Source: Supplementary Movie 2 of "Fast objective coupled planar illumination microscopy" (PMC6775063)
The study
The authors build a faster light-sheet microscope, in which the light-sheet optics and detection objective are scanned together through the sample and the image can be split across cameras, and test it by calcium imaging in the brain of living larval zebrafish.

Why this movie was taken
It is a demonstration recording of the forebrain of one 5-day-old HuC:GCaMP6f larva (pan-neuronal calcium indicator), embedded in agarose and not paralysed. Grayscale is baseline fluorescence; magenta is the change in fluorescence (∆F). The montage (5 columns, 8 rows) shows individual slices of one 40-slice volume, 5 µm apart; slice order and direction are not labelled. The clock and volume-scan number cover the bottom-right position. The imaged volume is 223 × 127 × 200 µm, 0.65 µm per pixel laterally as acquired; no scale bar. 20 volumes per second, played in real time; the clock runs from 00:00 to 00:10 (scans 1 to 201), an excerpt from a 20-minute recording.

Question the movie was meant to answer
Where and when does the calcium signal change across the slices of the forebrain volume, at this volume rate?

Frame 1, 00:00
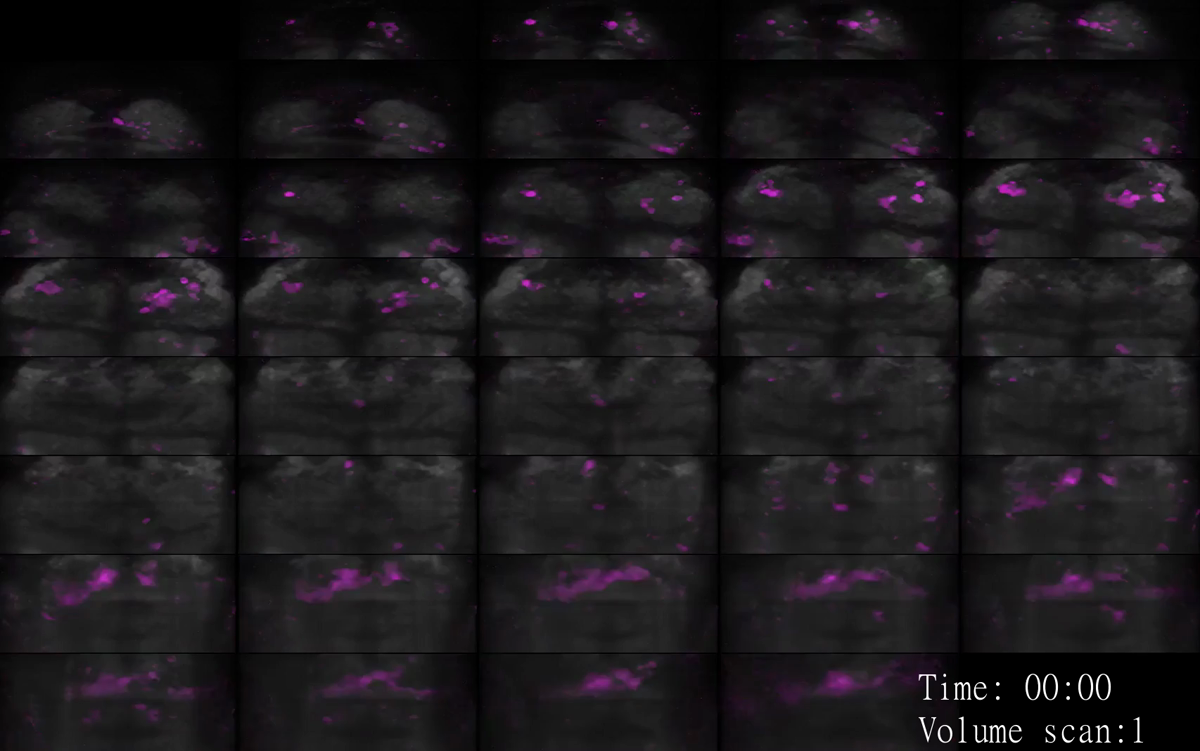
The forebrain of this 5-day-old larva is a living network of neurons, most of which express the cytoplasmic calcium sensor GCaMP6f through the HuC promoter. When a neuron fires, calcium enters through voltage-gated channels, binds the sensor and brightens it; pumps and exchangers then clear the calcium. In other work GCaMP6f signals rise within roughly a hundred milliseconds and fade over several hundred milliseconds or longer, so 20 volumes per second should follow calcium transients, though not individual spikes. The recording asks where and when such activity arises across the depth of the forebrain; no stimulus is described, so it is probably spontaneous.

At the start, activity is already sparse and patchy. Baseline fluorescence outlines paired lobes either side of a dark midline, and a minority of sites within them show raised calcium. Compact, soma-sized spots and small clusters occupy both hemispheres, several recurring in adjacent slices as expected for cells or groups spanning more than 5 µm. The middle slices are nearly silent. Toward one end of the stack, a broader, diffuse band extends across the midline, possibly active neuropil or commissural fibres, although scattering or tissue movement could also blur it. One time point cannot show whether these signals are rising, sustained or decaying.

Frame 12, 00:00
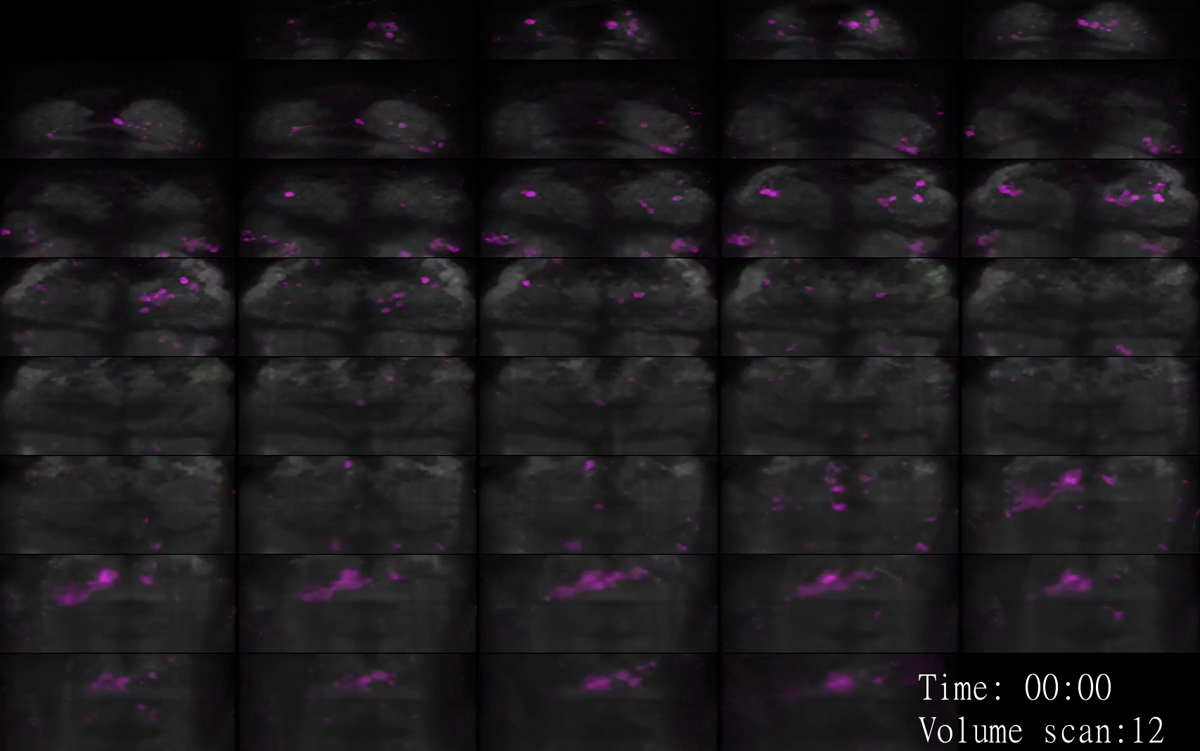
Over about half a second, much of the raised calcium is decaying, so the opening pattern was probably the tail of activity that began before the excerpt. In the slices with paired lobes, the cluster in one hemisphere shrinks steadily and almost vanishes in some planes, while its counterpart loses less and breaks up mainly at its margins into soma-sized spots. This gradual loss fits calcium clearance and dye unbinding after firing has slowed. Several compact cells stay bright, including in the first slices, so they are probably still firing or were more strongly loaded.

The diffuse band near the other end of the stack also contracts, losing much of one flank and a patch across the midline, while its core persists. One flank going while the core holds favours fading calcium over a shift of the whole brain, but the grayscale is a baseline image that may not show brief movement, and scattering may still blur the band. Against this decline, a small midline spot a few slices before the band brightens from about 0.2-0.3 s, probably newly active cells. Activity is thus locally timed, not rising and falling together.

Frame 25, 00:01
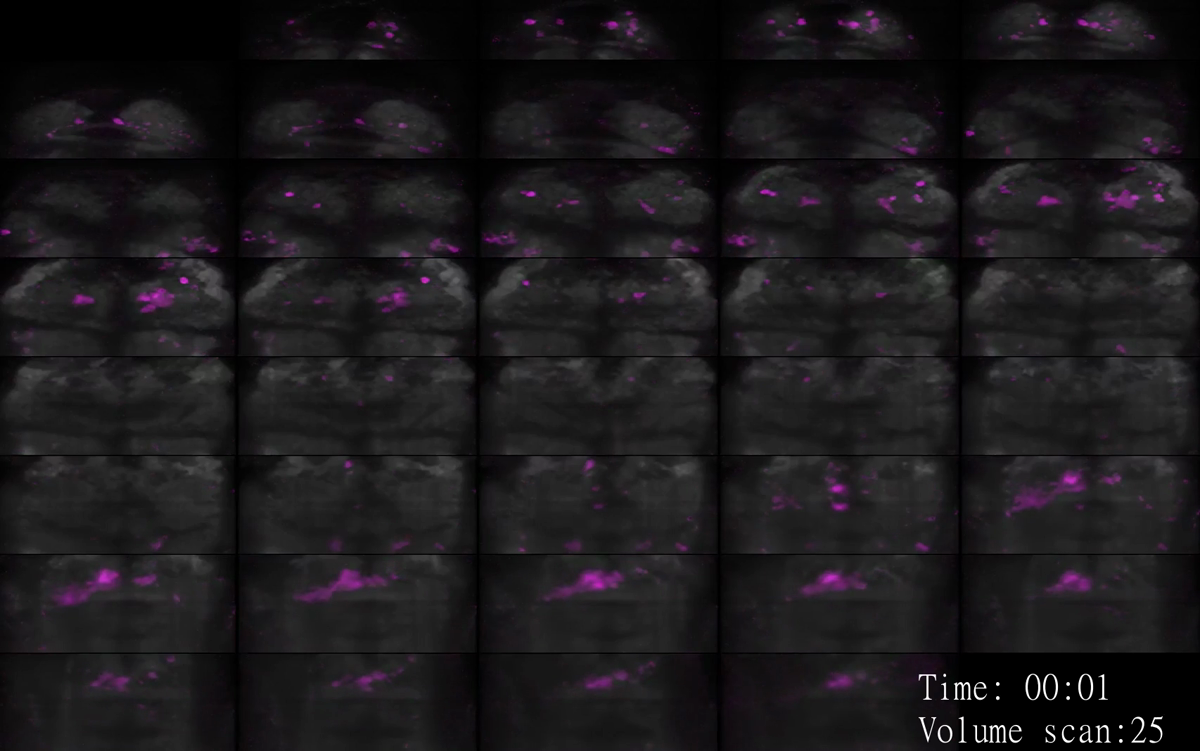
A new event builds in both hemispheres of the paired-lobe slices. In one, the larger cluster starts climbing gradually at about 0.7 s. In the other, a small patch near the midline switches on at 0.85 s and is fully bright by 1.0 s, in about 0.15 s; this fast rise and later persistence fit a burst of firing loading GCaMP6f. The larger cluster is still strengthening at the end of the interval and fills the gaps between already active spots, so local neuropil probably joins the somata. The overlapping onsets suggest shared input or commissural coupling, though the different speeds mean the two sides were not driven identically. The event spans roughly four or five slices, about 20 µm of depth.

In the first slices, a compact group near the midline of the quieter lobe jumps to full brightness at 0.85-0.9 s, within about two volumes and together with the small patch. Coincidence across separate parts of the stack hints at a common drive.

Meanwhile a more lateral cluster in one hemisphere keeps fading, so neighbouring groups run on different schedules. Toward the other end of the stack, two midline spots intensify while the diffuse band thins on one flank. The middle slices remain nearly silent.

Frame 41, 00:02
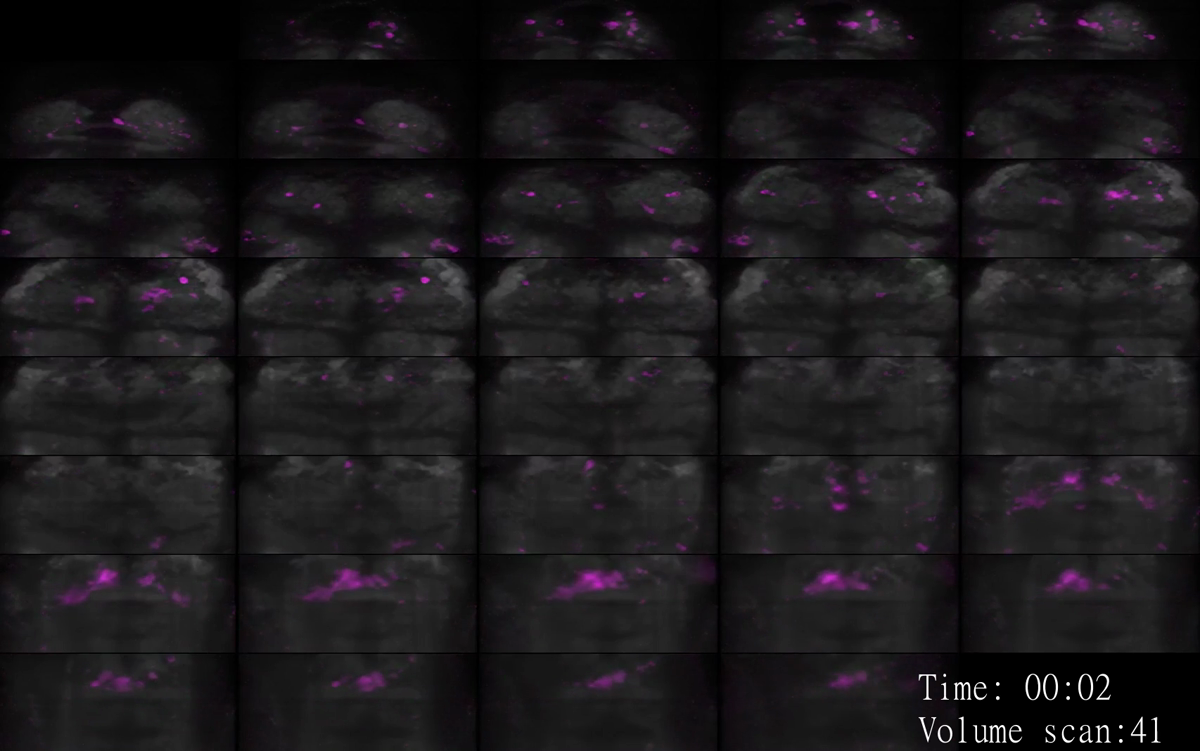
The bilateral event peaks and then winds down, on different courses in the two hemispheres. The small patch peaked near 1.1 s and fades slowly, losing about half its signal by 1.7 s: a fast rise and slower fall, as a brief firing burst followed by calcium extrusion and unbinding from GCaMP6f would produce. The larger cluster keeps growing until about 1.4 s, then falls about as quickly as it rose and breaks into separate soma-sized or smaller pieces. Its slow climb was probably many cells joining over half a second. One compact cell beside it stays bright throughout, so it is probably still firing.

At 1.3-1.45 s, groups on the lateral side of that same hemisphere brighten together across several neighbouring slices and mostly fade within about half a second, so the peak recruits cells well beyond the cluster. In the middle slices, small spots on either side of the midline strengthen in one plane and persist.

In the band, the core persists while one flank weakens and the opposite flank brightens, making a more symmetrical arch across the midline. These opposite changes argue against uniform bleaching or a global intensity shift, and suggest separately timed populations, though local movement remains possible.

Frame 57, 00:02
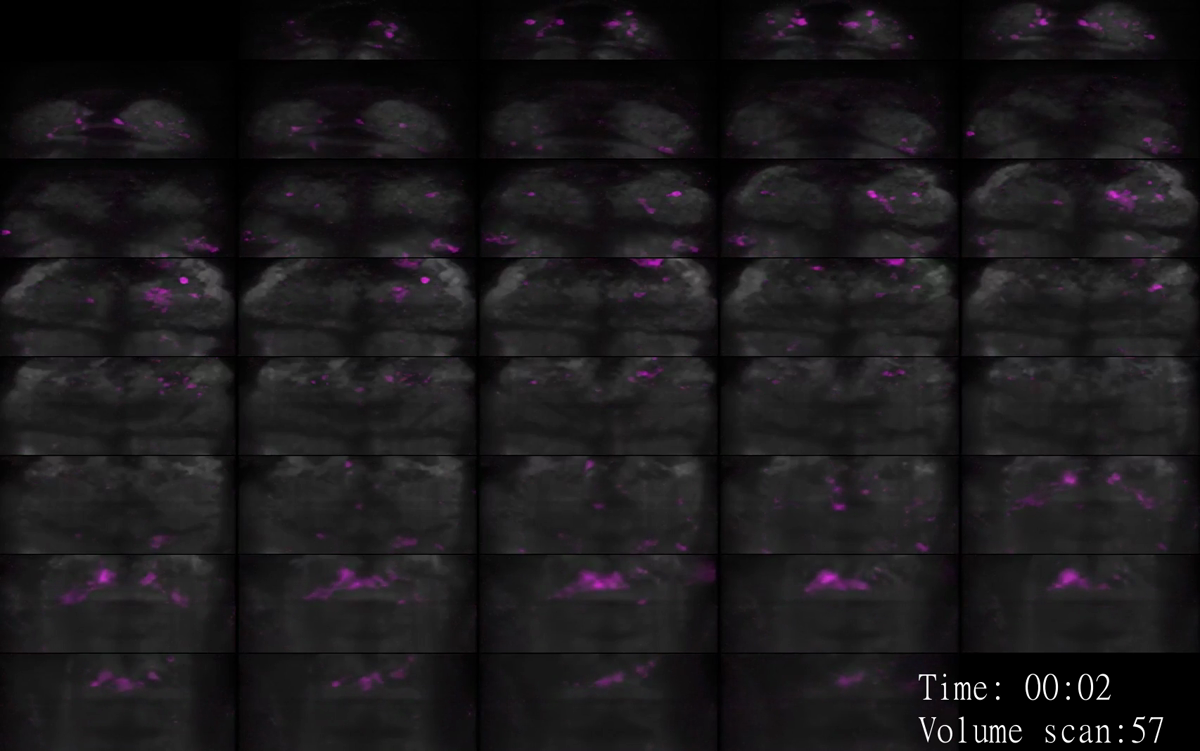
A second wave of bursts now arises at both ends of the lobe planes. The sharpest is in the first slices: at 2.25-2.4 s a group near the midline of the quieter lobe, at the same place that fired at about 0.9 s, jumps back to full brightness across four slices, then dims. In the opposite hemisphere, small lateral groups in slices on the band side of the paired-lobe planes brighten from about 2.0-2.2 s. A patch at the edge of the imaged field follows at about 2.4 s and is near full strength by 2.6 s, across two or three slices. These onsets within about half a second of each other could reflect a shared input, spread through circuits or coincidence. The edge patch is cropped, and because the larva is not paralysed, local movement could contribute to it.

The earlier bilateral pair has also become asymmetric. One patch fades to a few specks, while its counterpart consolidates and re-brightens from about 2.4 s, with an elongated group strengthening one slice away. Calcium clearance alone would not reverse the decline, so that side has probably resumed firing; any coupling between the patches is not obligatory.

Meanwhile, several midline spots fade and the diffuse band thins at its flanks, leaving its core active.

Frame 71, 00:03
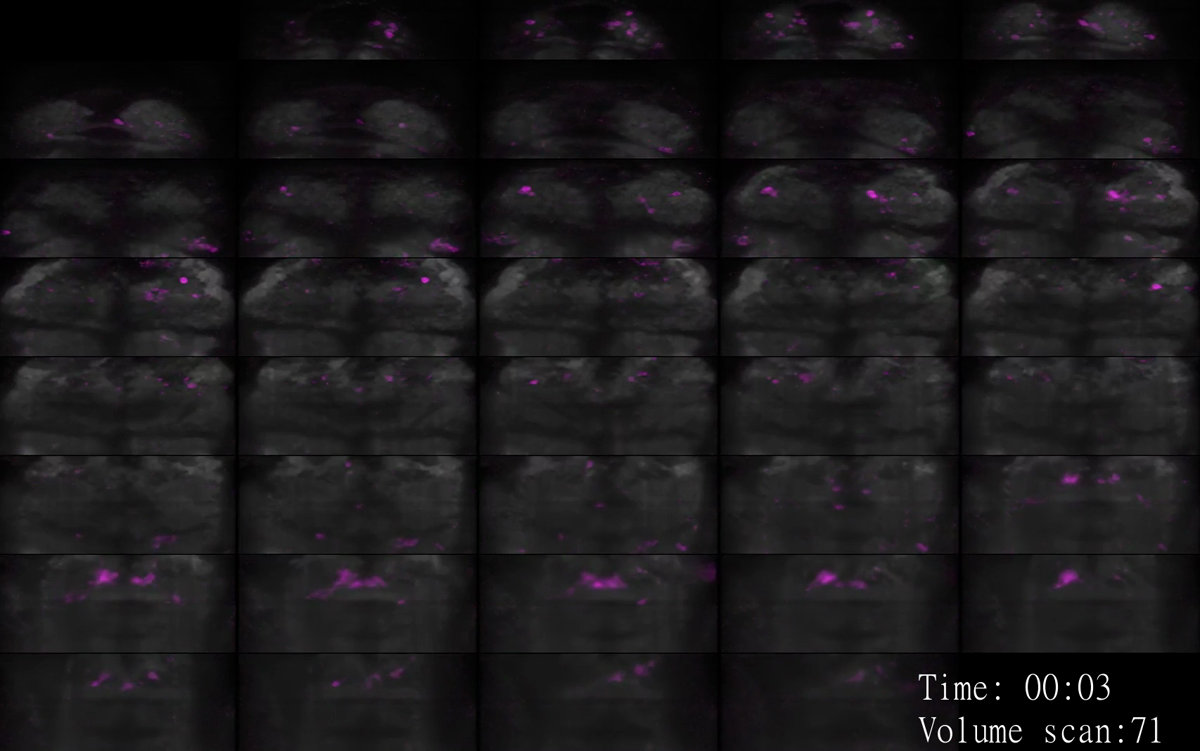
The lateral burst is ending while neurons in the opposite lobe begin a separate event. The patch at the edge of the field peaks at about 2.9-3.0 s, then shrinks to about a fifth of its strength by 3.5 s. It rose in about 0.2 s, held, and faded more slowly in place, which fits firing followed by calcium clearance better than a brief movement, though its cropped edge leaves movement possible. The elongated group and the clusters near it also break into smaller spots, though two compact foci stay bright.

In the quieter lobe, a soma-sized focus strengthens from about 3.1 s and spans about three slices, so it is probably one cell or a tight group. A few planes toward the band, small groups on that same side brighten as their opposite-side neighbours fade. Activity has partly shifted between hemispheres; reciprocal inhibition could do this, but so could independent timing.

The diffuse band loses its flanks and thins, leaving separate foci on either side of the midline. Its strongest core survives, so that population is probably still being driven.

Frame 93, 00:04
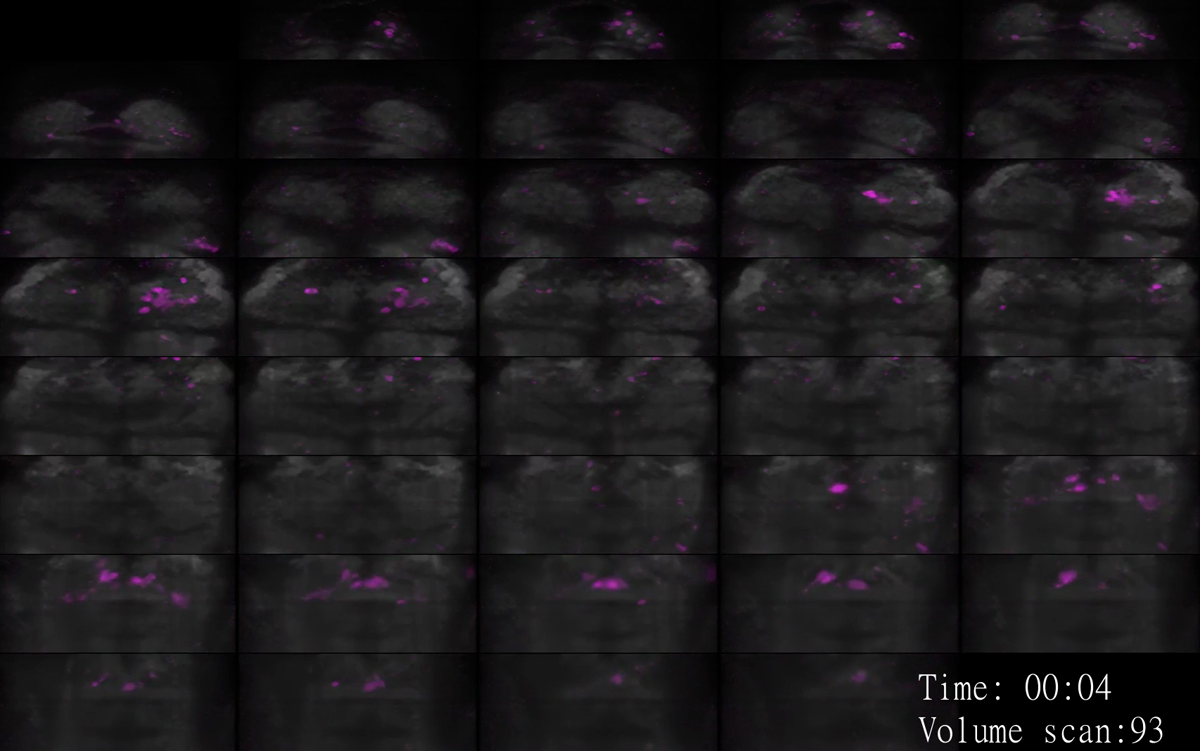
A fresh burst swings activity back toward the hemisphere that had been fading. In the opposite lobe, the focus spanning about three slices is already falling by about 3.6 s and is nearly gone by 4.4 s, as calcium clearance after firing predicts. From about 3.7 s, a small spot in that lobe and a much larger cluster in the other hemisphere begin to brighten within about 0.1 s of each other, a few slices toward the band. Neither clearly leads, so shared input is at least as likely as recruitment from one side to the other. The small spot has nearly levelled by 4.4 s, while the cluster has reached several times its starting signal and is still bright at the end of the interval, consistent with cells being added over most of a second. The bright compact cell beside the cluster dims as its neighbours rise, so local cells do not fire as one block.

Just before the band, a midline group ignites from about 3.6 s and stays bright, probably through sustained firing. The band's flanks keep changing while its core persists, and a diffuse lateral patch emerges from about 4.4 s, too recently to separate neuropil activity from local movement.

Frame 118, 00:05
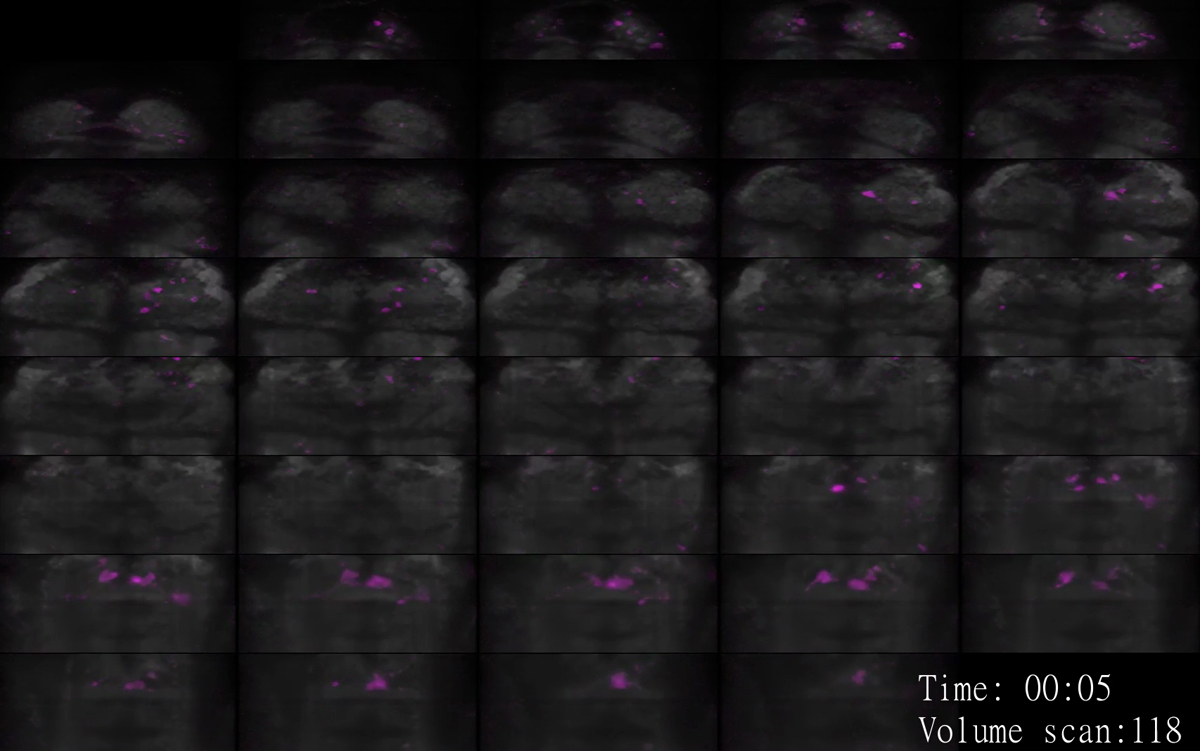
The hemisphere's large cluster stays strong, peaking at about 5.0 s, then winds down quickly from about 5.1 s, so its neurons probably keep firing for a second or so before calcium clearance takes over. By 5.5 s the cluster has split and lost more than half its signal, and by 5.9 s mainly soma-sized foci remain. The fill between them goes first: probably neuropil, whose thin processes generally clear calcium faster than somata, though dim signal dropping below visibility would look similar. A separate patch at the opposite edge of the field, in the slices just before the paired-lobe planes and active throughout the excerpt so far, fades steeply over the same half second, perhaps through a shared drive ending.

Other cells start as these stop. A lateral compact cell a few slices toward the band, already faint at 4.6 s, triples in brightness by about 5.4 s and holds, and small foci strengthen in the first slices' quieter lobe. In the band, one thin flank fades while the core swells in the last planes and a group across the midline joins in a neighbouring plane. Opposite changes within adjacent planes again favour separately timed populations over a uniform brightness drift.

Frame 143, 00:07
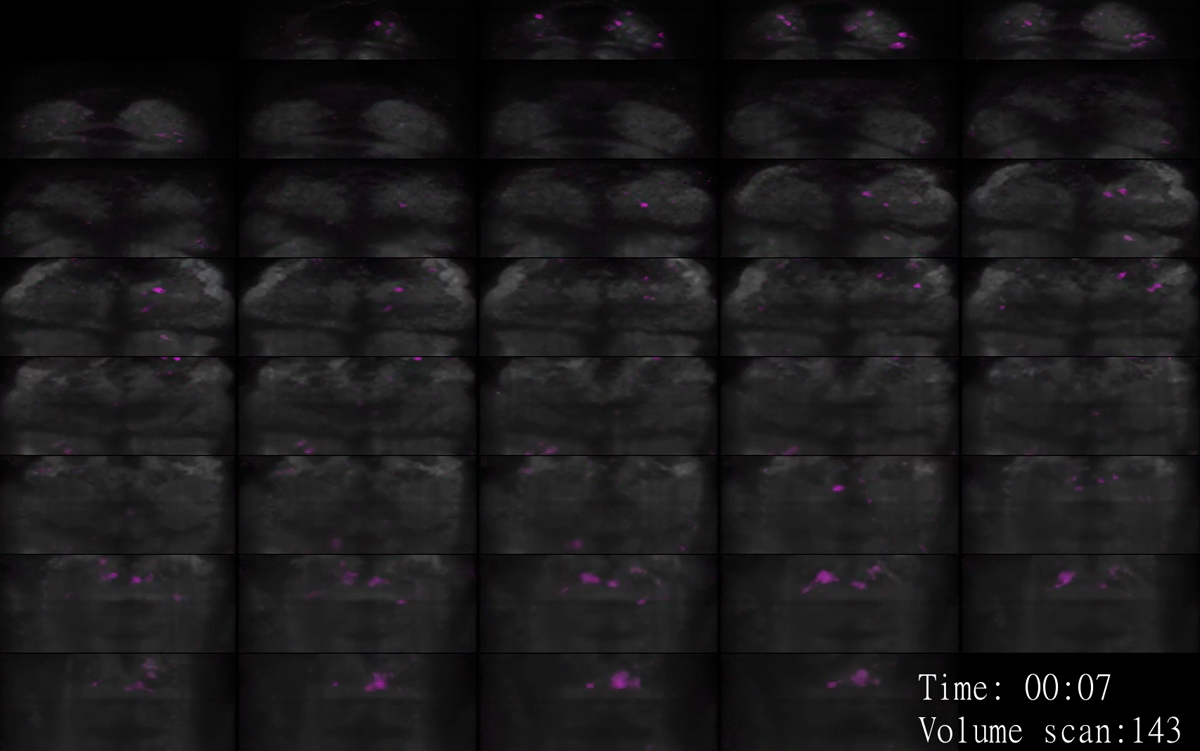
The neurons left from the large cluster's burst mostly fall silent, and a smaller set takes over. The lateral compact cell dims from about 6.1 s, losing only about a third of its signal in a second. GCaMP6f itself decays at roughly 1-5 per second at 20 °C [PMC5138832], so this cell's firing is probably tapering, not stopping at once. In the same hemisphere, one soma-sized focus regains strength to about 6.7 s while its neighbours fade, and another appears a few slices away at about the same time. This looks like individual cells firing, not a renewed cluster-wide burst. In the first slices, a near-midline spot flashes for only about 0.2 s at 6.0 s, brief enough that local movement could contribute.

The band's activity is redistributed. Its midline mass shrinks and separates, while the thin oblique tail on one side's group persists, so it is probably active neurites or a row of small cells. In the last planes the core widens and a separate compact focus appears beside it from about 6.4 s, as the group just before the band fades. The diffuse lateral patch there is gone by about 6.2 s.

Faint patches strengthen at the field edge across several formerly quiet middle slices, but they are cropped, so local movement remains possible.

